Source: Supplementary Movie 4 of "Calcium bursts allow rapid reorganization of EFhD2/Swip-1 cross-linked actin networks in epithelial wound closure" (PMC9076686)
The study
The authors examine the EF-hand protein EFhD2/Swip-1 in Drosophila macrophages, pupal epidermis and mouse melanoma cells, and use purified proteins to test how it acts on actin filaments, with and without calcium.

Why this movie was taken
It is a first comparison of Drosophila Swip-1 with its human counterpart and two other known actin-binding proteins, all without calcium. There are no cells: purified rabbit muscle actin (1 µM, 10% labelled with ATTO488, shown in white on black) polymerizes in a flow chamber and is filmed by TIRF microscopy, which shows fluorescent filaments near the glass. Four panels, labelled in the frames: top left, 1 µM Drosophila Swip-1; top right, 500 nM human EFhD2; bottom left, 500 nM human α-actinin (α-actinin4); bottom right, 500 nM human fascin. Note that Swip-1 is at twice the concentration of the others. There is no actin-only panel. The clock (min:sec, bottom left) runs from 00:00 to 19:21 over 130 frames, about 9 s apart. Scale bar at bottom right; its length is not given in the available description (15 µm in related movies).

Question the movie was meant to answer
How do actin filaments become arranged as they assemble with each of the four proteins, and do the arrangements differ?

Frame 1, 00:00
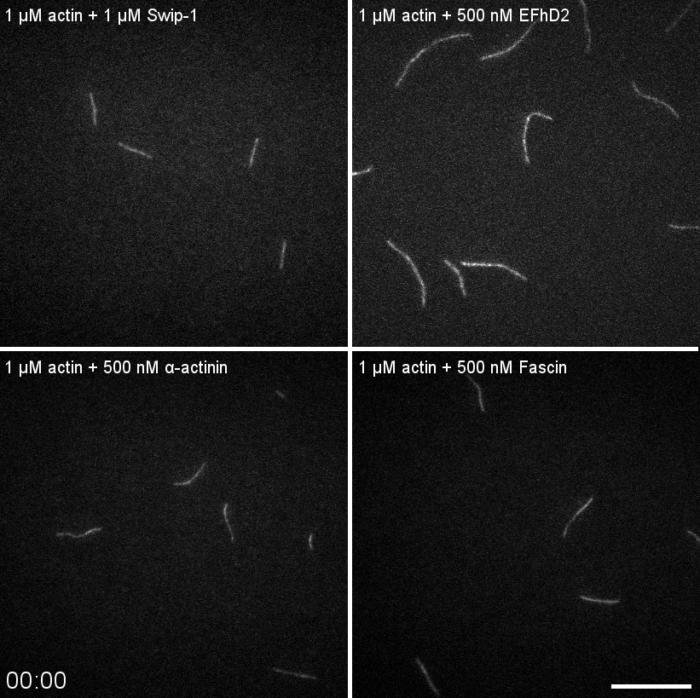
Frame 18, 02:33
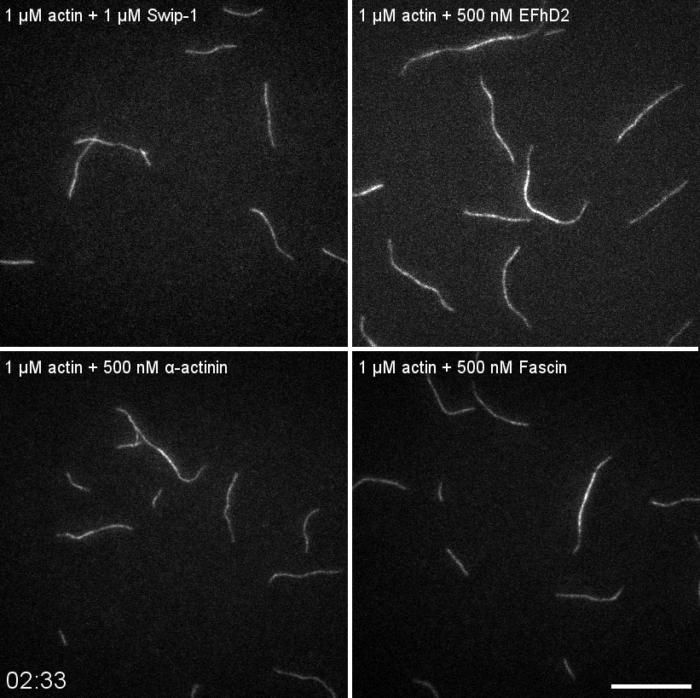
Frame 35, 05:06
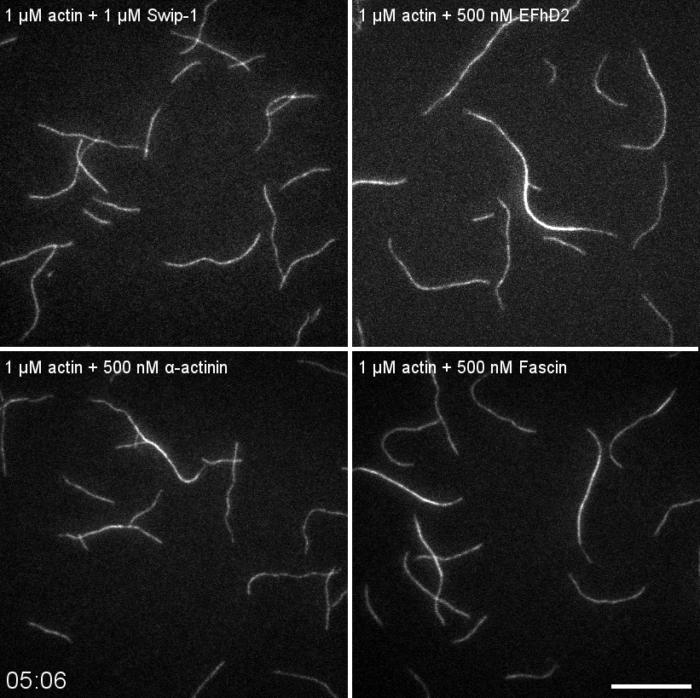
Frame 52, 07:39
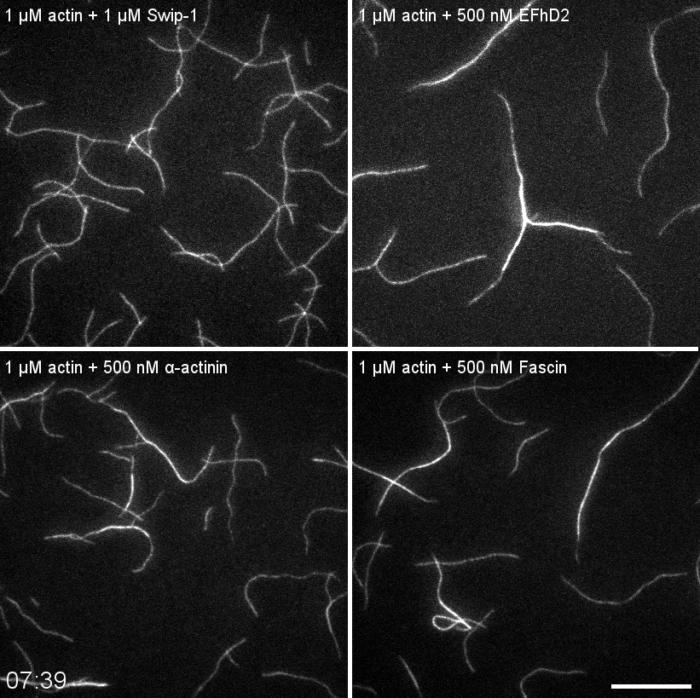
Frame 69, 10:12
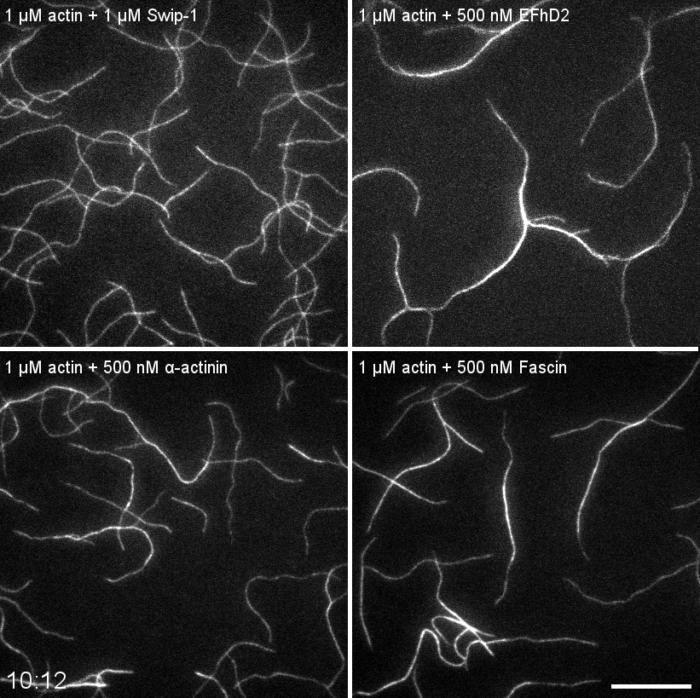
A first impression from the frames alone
New short Swip-1 filaments appear on or beside existing filaments and then elongate, resembling branching without a branching factor. Seen: at 02:06 a stub touches the right tip of the first linked filament, then lengthens through 03:18, 03:45 and 04:21. Another short filament appears beside the lower arm by 03:18 and looks like its branch at 03:45. A third stub lies under the left-edge filament at 03:45 and forms a T by 04:21. Large areas remain empty meanwhile. Inference: Swip-1-coated filaments may capture very short seeds from solution, or Swip-1 may promote nucleation beside existing filaments. Either would explain how the panel goes from about four filaments to the densest field. Purified actin has no Arp2/3 unless it is a contaminant, so apparent branches need explaining.

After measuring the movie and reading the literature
Branch-like actin stubs are mostly captured loose filaments
In the Swip-1 panel 14 of 18 new actin filaments were loose when first seen and 10 of those 14 later joined other filaments, so most apparent branches look like ordinary cross-linking, although a few that already touched a filament when first seen remain open.

Limits first. Swip-1 is not visible, Movie 4 has no actin-only panel, births were marked by hand by one reader, and angles and dwell times were not measured. What follows shows how filaments arrive, not why they stick.

The first reader saw short filaments on or beside older ones in the Swip-1 panel and asked whether they are branches. The stubs are real. The lower-arm one is a speck first seen free, 14 pixels from the arm. It tumbles, grows, meets the arm around frames 24-28 and is loose again by 30-32. The left-edge one is free when first seen, 21 pixels away. The right-tip one touches on first view, but then extends on both sides of the contact, so it crosses rather than branches.

Across frames 2-36, 14 of 18 interior filaments were free when first seen, and 10 of those 14 had joined another filament by frame 46. Overall, new filaments were no nearer to old ones than random placement predicts: mean percentile 0.46, and 8 within 15 pixels against 6.7 expected.

Some results count against a clean answer. Four of 18 touched a filament on first view, against about 2.2 expected (p about 0.17). One of these landed at full length and one is the crossing stub; two have no such explanation. The test has only 50% power if a quarter of births were branches. In Movie 5 with 1 µM Swip-1, one filament also first appears already in contact. But in actin alone, too, a filament appears beside and touching another and stays close or crossing through frames 81-151. A branch-like look therefore does not need Swip-1.

Filament density does not settle it. Movie 5 ends about 2.5-fold (0.1 µM) and 1.9-fold (1 µM) above actin alone. In calcium the 0.1 µM panel is doubled where few cross-links are reported, and the 1 µM panel is not raised. These are single fields with unknown delays.

So "capture" is supported for most events in this panel, by filaments of various lengths. "Nucleation beside filaments" is unsupported, and as a minority route not excluded.

The source paper already shows and counts capture: Fig. 3h-i and Supplementary Fig. S3. Movie 15's legend separates Arp2/3 branches from Swip-1 cross-links. I saw at least two separations in this calcium-free panel, where Fig. 3i counts almost none; scoring may differ. A pyrene study found that Swiprosin-1 does not promote Arp2/3-mediated polymerization. What is left as new is a null birth-position test in one movie. Pyrene assembly with Swip-1 alone and two-colour seeds would decide the rest.

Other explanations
(a) Swip-1 nucleates beside existing filaments as the main route: about 4%. Against: 14 of 18 births free, positions random. As a minority route (up to about a quarter of births): not excluded, about 8%.
(b) Arp2/3 contamination: about 2%. Against: 2 of the 3 named stubs are free before contact, the third crosses its partner. Angles were not measured and contamination was not assayed, so this rests on behaviour only. The authors' Arp2/3 movie separates ~70-degree branches from Swip-1 cross-links.
(c) Swip-1 raises filament number or retention across the field: about 25%, compatible with capture. For: Movie 5 ends at 175 (actin only), 441 (0.1 uM), 327 (1 uM) skeleton px per 1e4. Against: no dose order, and in calcium 162, 343, 135. The 343, where the paper reports few cross-links, also does not fit retention by cross-links. Single fields, unknown start delays.
(d) Chance encounter without binding: a real contributor, more than I first allowed. In actin alone a pair stays close through sampled frames 81-151 of Movie 5. Against it as the whole account: in Movie 4 several T and X junctions hold their place over successive frames, e.g. frames 39-45, and the paper's counts show calcium-sensitive detachment. Dwell times were not measured against the control.

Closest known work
Nearest: PMC9076686 (source, opened): capture of short filaments by Swip-1, shown and counted in Fig. 3h-i and S3. Left as new: only where filaments first appear relative to existing ones, a null result in one movie.
PMC3830201 (opened in passages): pyrene assay with Arp2/3 and VCA; Swiprosin-1 did not promote that polymerization or replace VCA, but clustered F-actin. Differs: GST-Swiprosin-1, bulk assay, no Swiprosin-alone nucleation test in the passages read.
PMC3744483 (opened in passages): Swiprosin-1 bundling by sedimentation; no nucleation assay in the passages read.
PMC9479110 (opened in passages): fascin bundling by filament encounters in TIRF with methylcellulose; bundles rather than T junctions.
PMC10070769 (opened in passages): review restating orthogonal cross-links by Swip-1.
PMC5156911, PMC3762362: titles and abstracts only.

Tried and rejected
Side nucleation as the main route: random-placement test, three mask thresholds. Power used simulated branches, not a real branching movie; Movie 15 was viewed but not measured because it also contains Swip-1. My earlier statement that control contacts simply slide apart was too strong: single-frame crops show one pair staying close or crossing through frames 81-151. My earlier claim that capture repeats in 3 of 3 movies is withdrawn: only Movie 5 was followed frame by frame. Density against actin-only: higher without calcium, not ordered by dose. The red overlay in the Swip-1 frame 2 tile of a check is an indexing wrap-around. Not done: branch angles, dwell times, elongation rates (Movie 4's scale is unstated).

